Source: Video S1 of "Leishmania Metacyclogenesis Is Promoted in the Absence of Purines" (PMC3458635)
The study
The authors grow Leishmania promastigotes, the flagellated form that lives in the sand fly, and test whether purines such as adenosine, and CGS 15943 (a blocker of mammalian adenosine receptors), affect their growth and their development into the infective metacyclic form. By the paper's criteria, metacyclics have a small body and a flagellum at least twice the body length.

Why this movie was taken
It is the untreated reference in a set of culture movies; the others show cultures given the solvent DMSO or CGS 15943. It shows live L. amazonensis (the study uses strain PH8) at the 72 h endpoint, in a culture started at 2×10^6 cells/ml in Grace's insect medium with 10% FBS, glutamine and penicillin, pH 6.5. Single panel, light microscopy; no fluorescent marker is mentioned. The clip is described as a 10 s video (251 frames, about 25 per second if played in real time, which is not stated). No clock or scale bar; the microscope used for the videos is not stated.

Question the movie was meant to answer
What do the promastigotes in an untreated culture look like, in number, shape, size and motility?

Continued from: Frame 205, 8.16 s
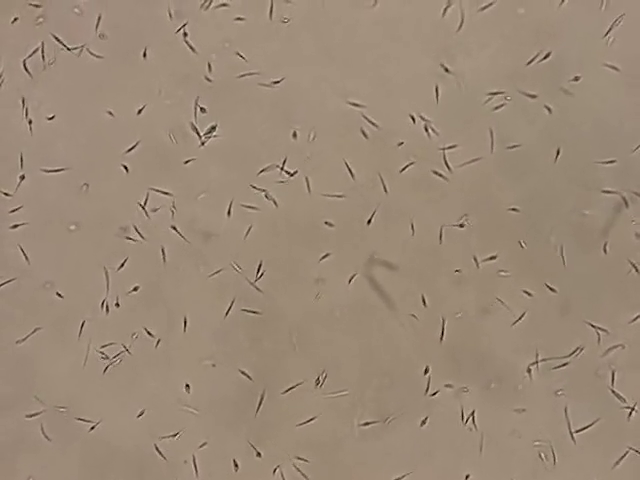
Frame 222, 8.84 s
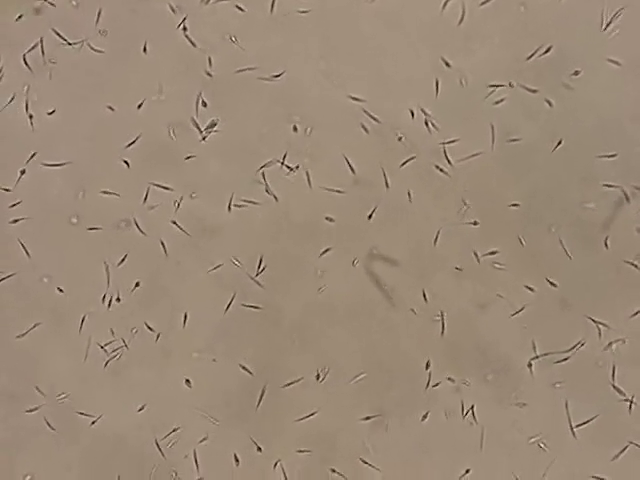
Flagellar beating takes promastigotes out of some groups and turns others into new ones. Left of the central cluster, the spindle that has been spinning nearly in place since early in the clip now leaves: it swings through upright by roughly 110° while advancing about a body length in 0.68 s, until it lies against an upright cell and a horizontal one. All told it has turned through more than one and a half revolutions in the same net sense, with pauses and small reversals. Turning first in place and then while travelling fits asymmetric beating better than a permanent hinge. Just above, a cell swings steeply until it bridges two clusters.

Farther left, two cells leave separate groups in the same direction, each covering roughly one and a half body lengths. That averages 20–25 µm/s under the earlier assumptions, while their former neighbours stay almost still.

The pale cell that reached a horizontal spindle in the lower middle has gone from its tip, so that contact was brief or only an overlap in depth. Near the centre, a dark spindle shrinks within about 0.3 s to a small refractile ring, probably by tipping end-on. Most cells hold position, and density looks unchanged.

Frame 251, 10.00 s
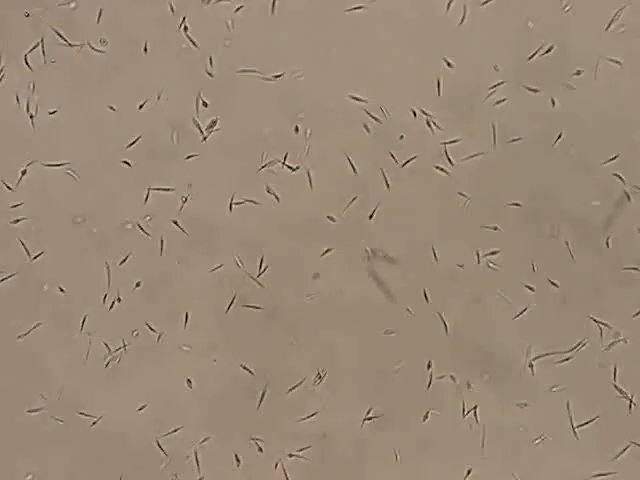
Flagellar beating keeps several promastigotes on long runs to the end of the clip. At left, a spindle that had just left a group swims on alone for about three body lengths in 1.16 s, roughly 25–30 µm/s under the earlier assumptions, and ends against another cell. It has been travelling since about 6.2 s, stopping only briefly beside other cells. Right of centre, a small cell that had overlapped an upright spindle leaves it and covers a little over two body lengths, darkening and paling along the way, probably as it rolls or changes depth.

In the lower middle, the circling swimmer meets the same horizontal spindle again at about 9.5 s, then swings across it. Part of the loop lay at the edge of view, but the path and turning sense match the first circuit. The lower bodies of the central cluster now stand apart from it. By contrast, the long chain at lower right persists, although its upright arm pales, probably through tilt or focus. The ring that formed near the centre shifts about half a body length and looks longer, supporting a motile, tipped cell.

Over 10 s the population stays dense, mostly spindle-shaped and only partly motile. That is too short to show growth or differentiation, and metacyclics still cannot be scored.

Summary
Flagellar dynein motors drive *L. amazonensis* promastigotes, and a subpellicular microtubule corset keeps their spindle shape. In this untreated 72 h culture, a motile minority swims among cells that hold position; nearly a hundred cells move by no more than half a body length over at least 9 s. Swimmers make sustained runs from the first second (1.24 s) to the last (10.00 s): one leaves the field by 2.04 s after more than five body lengths, and another travels from about 6.2 s to the end, with brief stops beside neighbours. Most estimates are 15–30 µm/s, occasionally up to 40, if playback is real time and bodies are about 10 µm. In *L. mexicana*, procyclics average about 18 and metacyclics about 30 µm/s with broad overlap (PMC8238501), so speed cannot identify the stage here.

Some cells turn instead of travelling (2.88, 6.04 s), and one circles back to the same neighbour (5.56, 10.00 s). Contacts turn over: ends meet at 5.16 s and part by 7.12 s, and partners exchange by 8.16 s, so many pairs are encounters, not dividing sisters. Some groups persist to 10.00 s. Spindles shrink to rings within about 0.3 s (5.56, 8.84 s), probably tipping end-on.

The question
Partly answered. Number: about two hundred cells are in view at 0.00 s, with similar density at 10.00 s. Field size and depth are unknown, so this gives neither concentration nor growth. Shape: slender spindles dominate, with shorter, plumper and a few rounded profiles, and no large rosettes (0.00, 3.12, 10.00 s). Size: only relative lengths are available, and tilting changes them (1.40, 5.56 s). Motility is answered best: a minority swims or pivots while most hold position (1.24, 3.84, 10.00 s), although stationary need not mean immotile. Metacyclics cannot be scored, because flagella are barely resolved. The companion CGS clip shows large multicellular clusters that are absent here, but one clip per condition, without a scale, cannot establish a treatment effect.

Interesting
1. Many stationary promastigotes keep both position and angle for 9–10 s, such as the horizontal spindle at upper left. They may adhere to the glass, or may have weak beating. The persistence is clear, the cause uncertain. Test: image at over 200 frames per second on plain and non-adhesive surfaces, with viability and metacyclic markers.

2. Brief contacts coexist with lasting groups, including the long chain at lower right and the upper-left cluster. Lasting groups could reflect flagellar or surface adhesion, incomplete division or settling together. I am confident that both kinds of contact occur, not why. Test: three-dimensional imaging, nuclear and kinetoplast stains, gentle shear, and longer tracking through division.

3. One cell left of centre turns more than one and a half revolutions in one net sense, nearly in place, before swimming off (2.88 to 8.84 s). Another, in the lower middle, follows a loop about three body lengths across and returns to the same neighbour at about 5.5 and 9.5 s, although it crosses another cell once and runs along the edge of view once. In *L. mexicana*, asymmetric base-to-tip beats rotate the cell (PMC7595685), which could explain the spinning; drag near the glass or asymmetric swimming could bend the loop. The turning is well supported, its cause is not. Test: high-speed imaging of a labelled flagellum, tracking wave direction alongside body movement at known heights above the glass.

